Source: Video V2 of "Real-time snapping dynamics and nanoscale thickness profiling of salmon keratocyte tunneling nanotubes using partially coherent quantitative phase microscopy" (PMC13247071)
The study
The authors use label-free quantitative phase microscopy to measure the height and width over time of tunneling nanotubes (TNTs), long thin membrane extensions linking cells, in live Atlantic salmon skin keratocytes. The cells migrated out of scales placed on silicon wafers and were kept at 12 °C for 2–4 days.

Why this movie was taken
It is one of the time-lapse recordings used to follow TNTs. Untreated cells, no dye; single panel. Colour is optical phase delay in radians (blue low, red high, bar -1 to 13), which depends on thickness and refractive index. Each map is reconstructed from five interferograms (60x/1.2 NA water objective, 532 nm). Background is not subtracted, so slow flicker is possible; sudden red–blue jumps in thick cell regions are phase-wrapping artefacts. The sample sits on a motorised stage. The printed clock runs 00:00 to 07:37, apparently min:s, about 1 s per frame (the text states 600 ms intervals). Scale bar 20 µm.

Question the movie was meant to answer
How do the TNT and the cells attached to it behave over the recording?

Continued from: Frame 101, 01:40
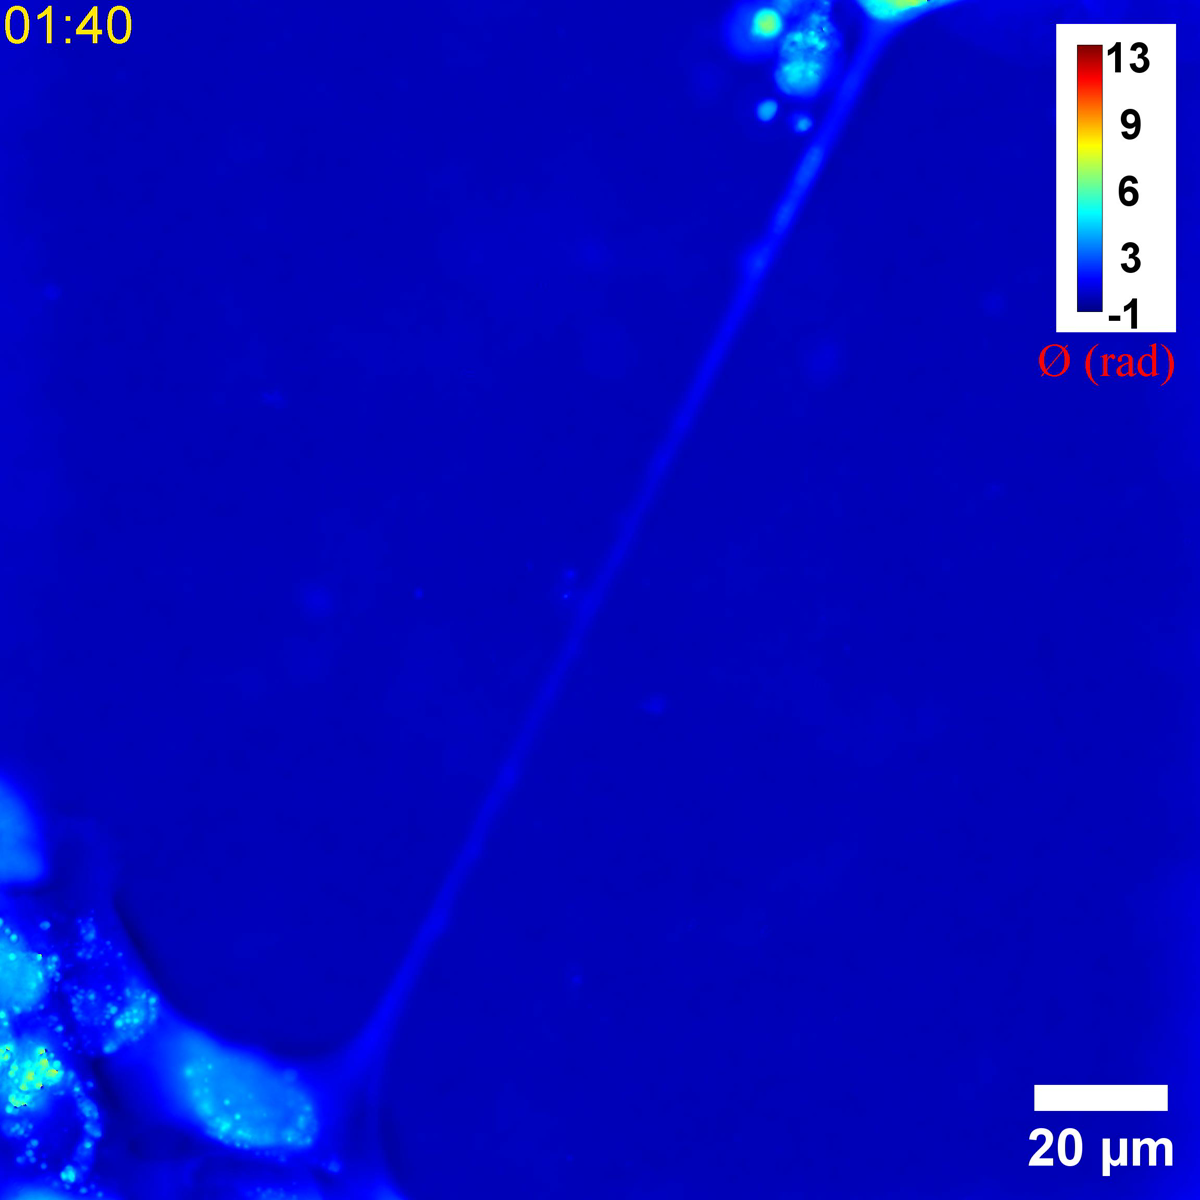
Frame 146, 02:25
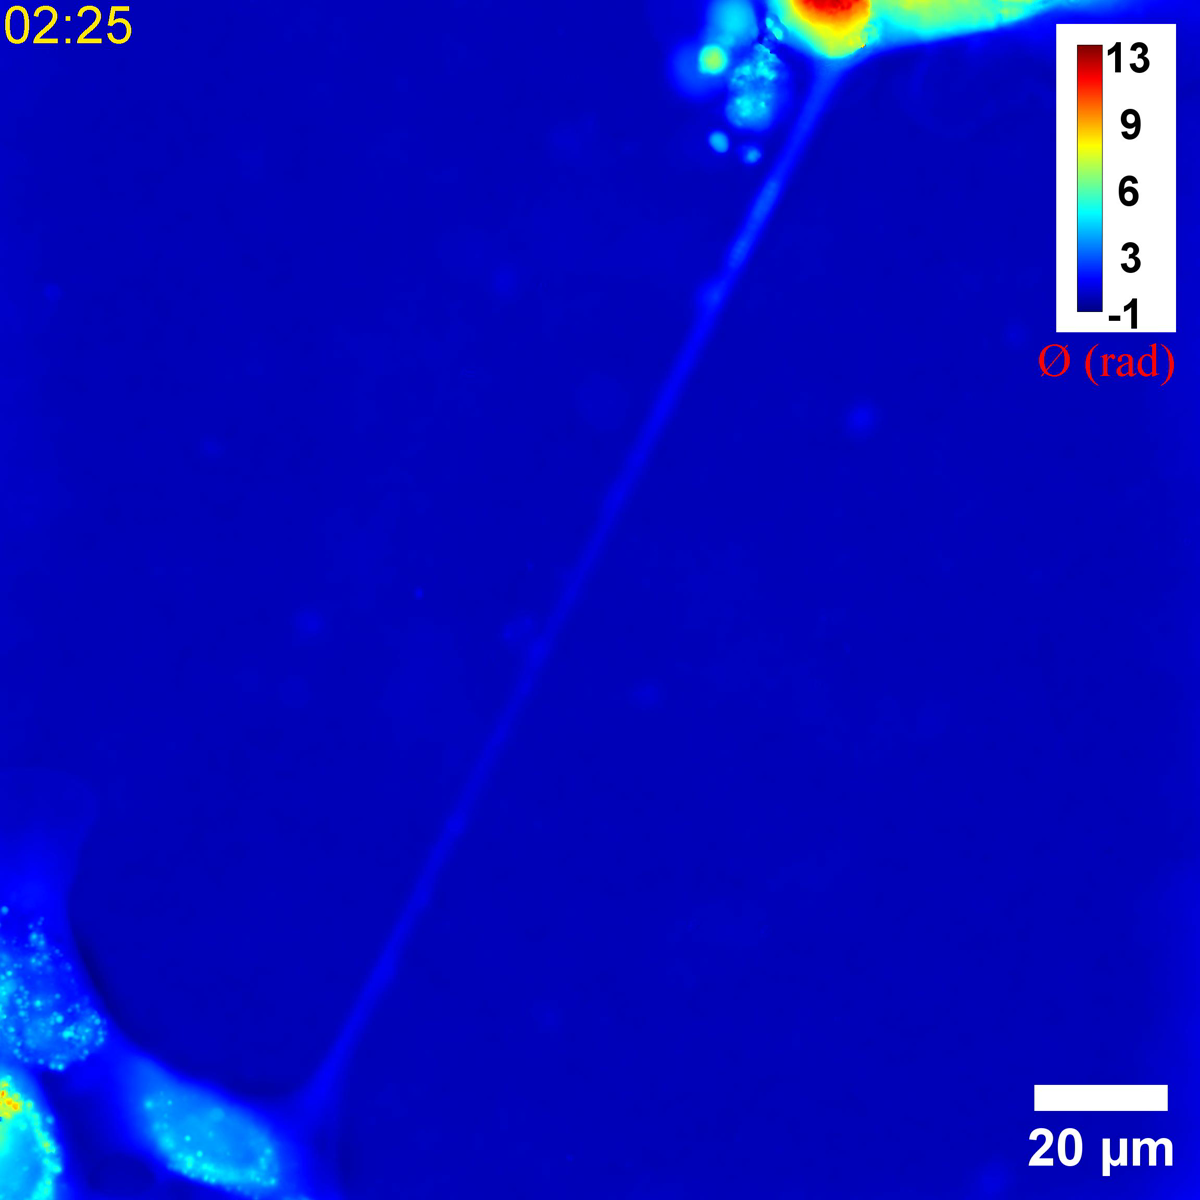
The cluster now advances a thin lamella into the open gap on the far partner's side, while the tube stays attached and straight. At the margin farther from the root, the faint veil has become a broader, slightly denser sheet. Its front moves outward by roughly 10 µm relative to the drifting cells, mostly after about 02:00, in a direction within some 30° of the tube's own line. Spreading against the drift favours true protrusion over a focus effect. In fish keratocytes, actin polymerisation drives such sheets at comparable speeds, so it probably does here.

Behind the sheet, the granule-rich cell body separates another 3 µm or so from the nucleus-like region beside the root, and its granules spread out. The cluster may therefore be spreading toward the far cells alongside its tether, rather than pulling against it.

The far partner is confirmed as a thick cell body with high phase at the tube's foot. The tube enters it through a short, narrow cone, so my earlier comparison with the broad near root was too strong. The far swellings keep their spacing, while the thickenings nearer the root move another 2–3 µm away from them, so the slow drawing-out of the tube continues.

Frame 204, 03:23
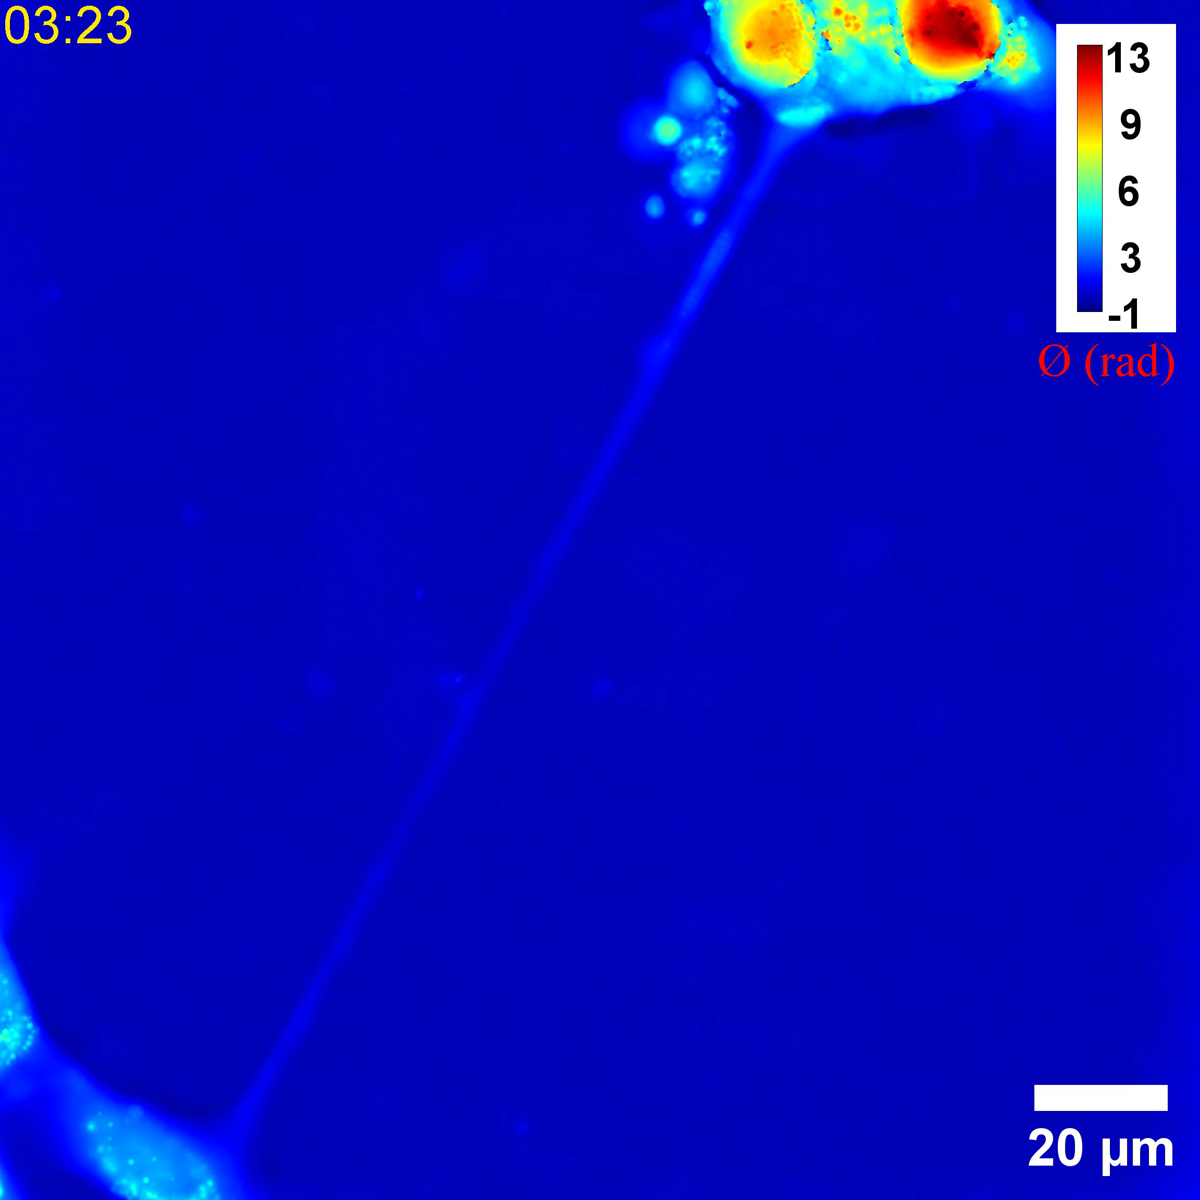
The two anchorages draw slightly closer, and the near cells seem to take tube in at the root while it stays straight. Within the shared drift, the far cells and swellings move about 12 µm but the near cells and root only 10–11 µm in a different direction, so the end-to-end distance falls by roughly 4 µm in 175. The loss lies almost wholly in the last 50 µm before the near root, where faint thickenings come about 5 µm closer to it. The stretch between those thickenings and the far swellings instead lengthens by some 2 µm. With no visible slack, this is better explained by membrane and cytoskeleton passing into the near cells, and the tube being stretched behind, than by contraction along its whole length. The swellings keep their spacing, so independent transport is still not evident.

The far anchorage, which I called a single cell body, now shows two thick domes about 15 µm across, probably two rounded cells or nuclear regions. Colour jumps within them are phase wrapping. The tube's foot also flares more broadly, suggesting local pulling.

Near the root, the granule-rich body and nucleus-like region separate by about 3 µm more. The lamella stops advancing clearly, then mostly drifts out of view, hiding its fate.

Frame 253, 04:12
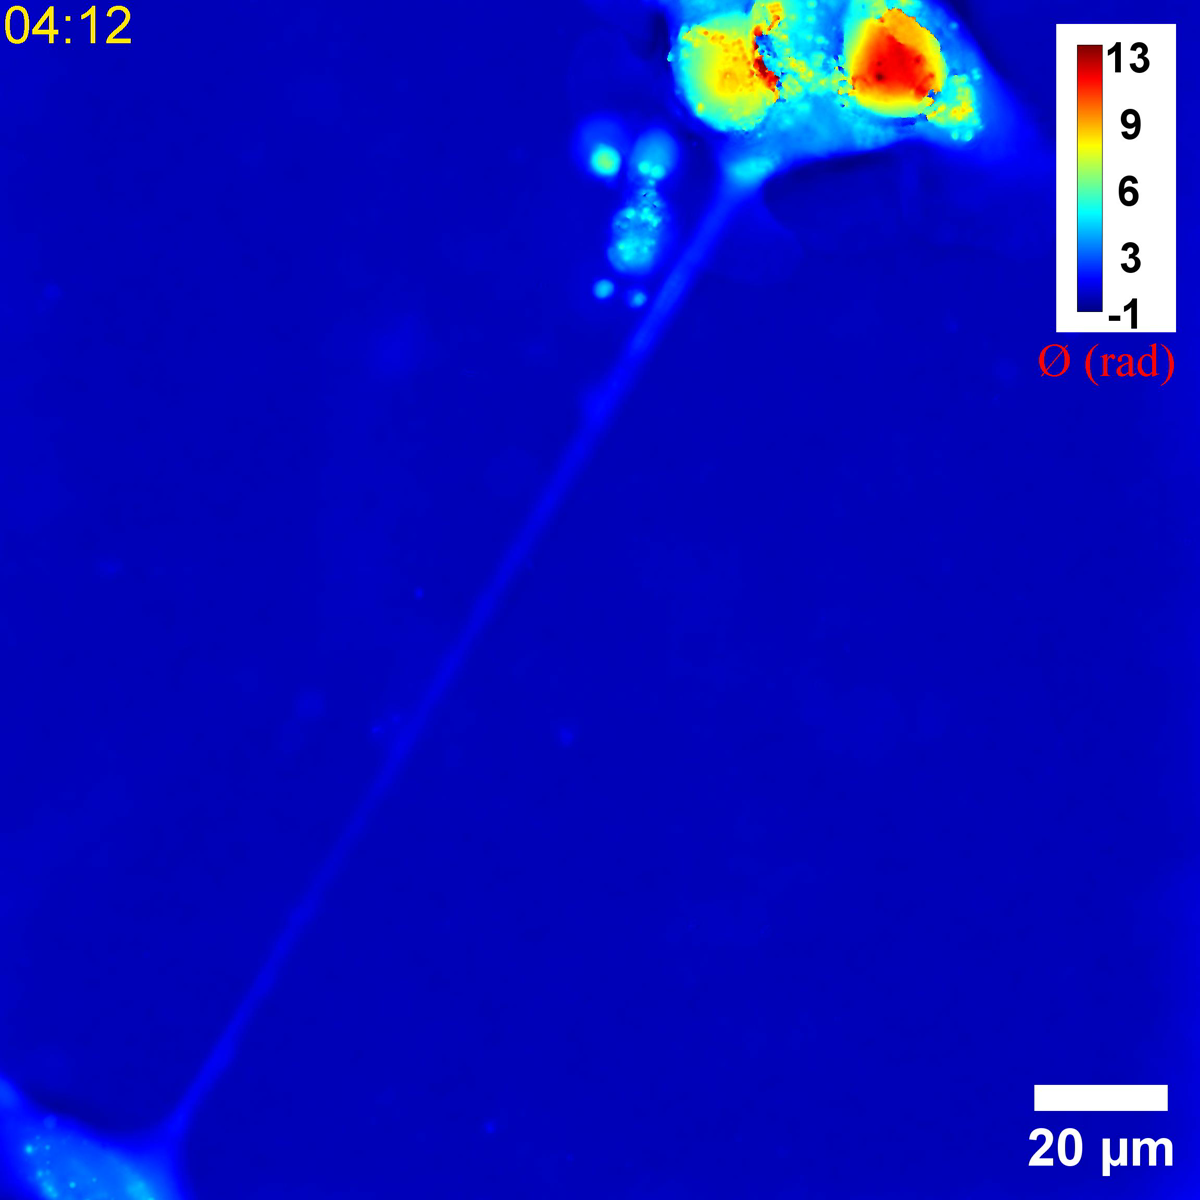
The two anchorages keep drawing together, and the tube takes up the change without going slack: about 173 µm falls to roughly 168 µm. Because it stays straight, it is probably still under tension, with membrane and cytoskeleton being absorbed as the cells approach each other. The loss again lies next to the near root, which comes some 5 µm closer to the nearest clear thickenings, while the tube between these and the far stretch does not shorten. Uptake at the near root therefore explains it better than contraction along the tube. The main swelling stays about 40 µm from the far foot, though small marks beside it slip 1–2 µm back toward the foot, so it may be starting to part from its surroundings.

The far partner is also remodelling. Its foot moves 2–3 µm farther from the thick domes, forming a longer tapered cone, as expected if tension draws the cell edge out. From about 03:48 a faint scalloped sheet becomes clearer beside this cone and persists, probably a thin lamella, though focus may contribute to its visibility.

The granular body nearby swings and spreads into a looser chain while the foot moves differently, further supporting weak attachment.

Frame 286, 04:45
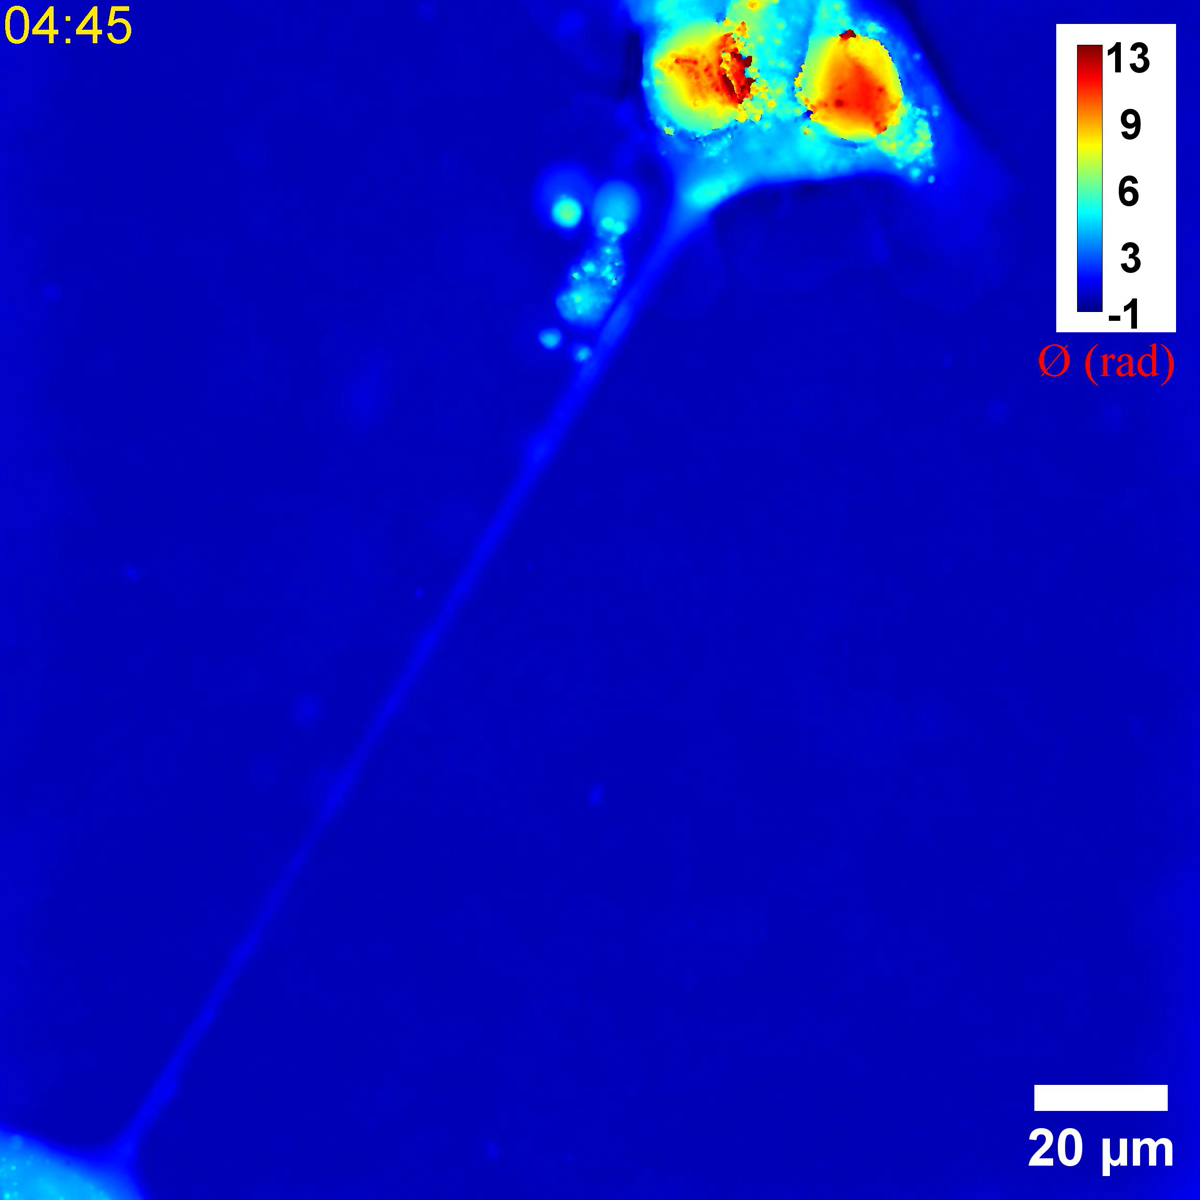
The anchorages almost stop approaching, while the main swelling begins to slide along the tube. The end-to-end span stays near 168 µm, but the main swelling moves roughly 4 µm farther from the far foot and about 5 µm closer to the near root. Part of this is shared: the second swelling and small marks beside it shift only 1–2 µm, and thickenings farther along 2–5 µm, as the tube goes on being drawn toward the near cells. The main swelling adds about 2 µm of its own, leaving the mark behind it and closing on the one ahead. It also becomes more compact and shifts from the side of the tube onto its line. A membrane bead or a vesicle moving along the tube now becomes plausible, and my earlier view of a fixed thickening no longer holds. The neighbouring granular body also shifts about 5 µm from the foot, so a cause acting on both, such as surface flow or a slow current in the medium, remains possible.

The far foot is drawn into a longer, broader cone, consistent with continued pull on the cell edge. Beside it, the scalloped sheet becomes visible along more of the concave margin, with faint ribs, favouring a real lamella, possibly folded or spreading.

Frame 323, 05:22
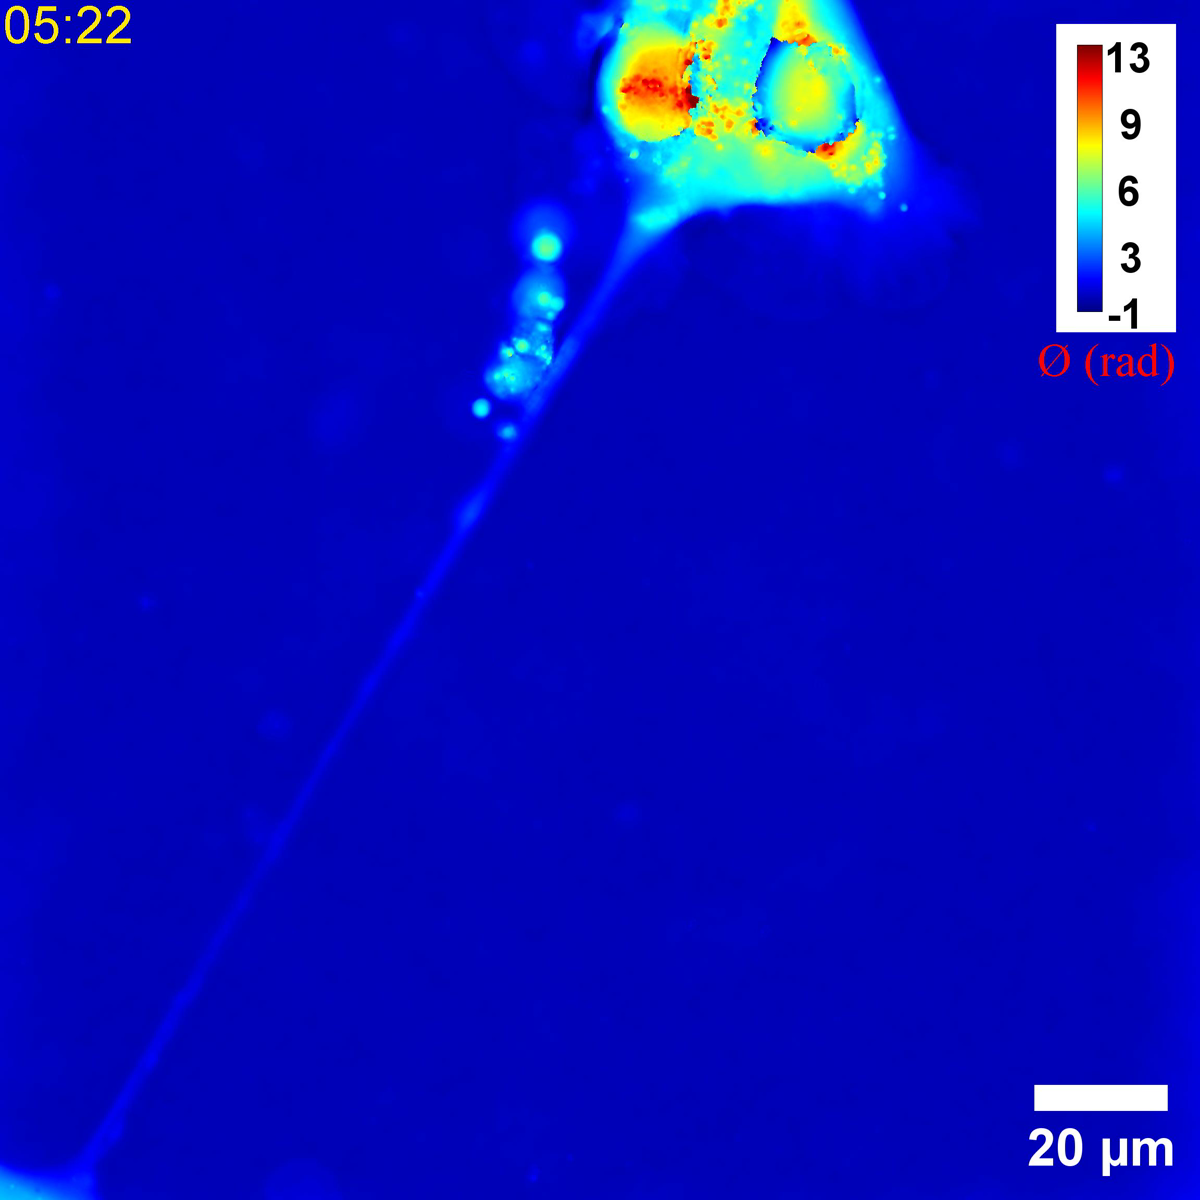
The main swelling now travels along the tube toward the near cells, independently of the tube around it. In 37 s it moves about 6 µm farther from the far foot and 7 µm closer to the near root, while the end-to-end span stays close to 167 µm. The second swelling and a small mark behind stay at almost the same distance from the foot until they are hidden or lost. The mark ahead, which also kept its distance from the foot, is reached by the swelling around 05:05 and is then indistinguishable from it. The far cell is therefore not simply feeding tube outward: a membrane bead or cargo moving at roughly 0.15 µm/s fits better, though phase cannot tell these apart. Near the root, a small thickening closes on it by some 4 µm, so uptake there continues.

Most of the granular body also slides 8–9 µm from the foot past the nearly stationary tube marks, while its outermost vesicle lags and the bent chain straightens. The body probably glides on the tube's surface; on neurites, attached vesicles glide at about 0.1 µm/s, driven by actin rearrangement [PMC8275823]. A slow current could also carry it.

The far foot and cell margin move another 2–3 µm from the thick domes, consistent with cytoplasm being drawn toward the tube. The ribbed sheet becomes fainter but remains. The abrupt fall in one dome is phase wrapping.

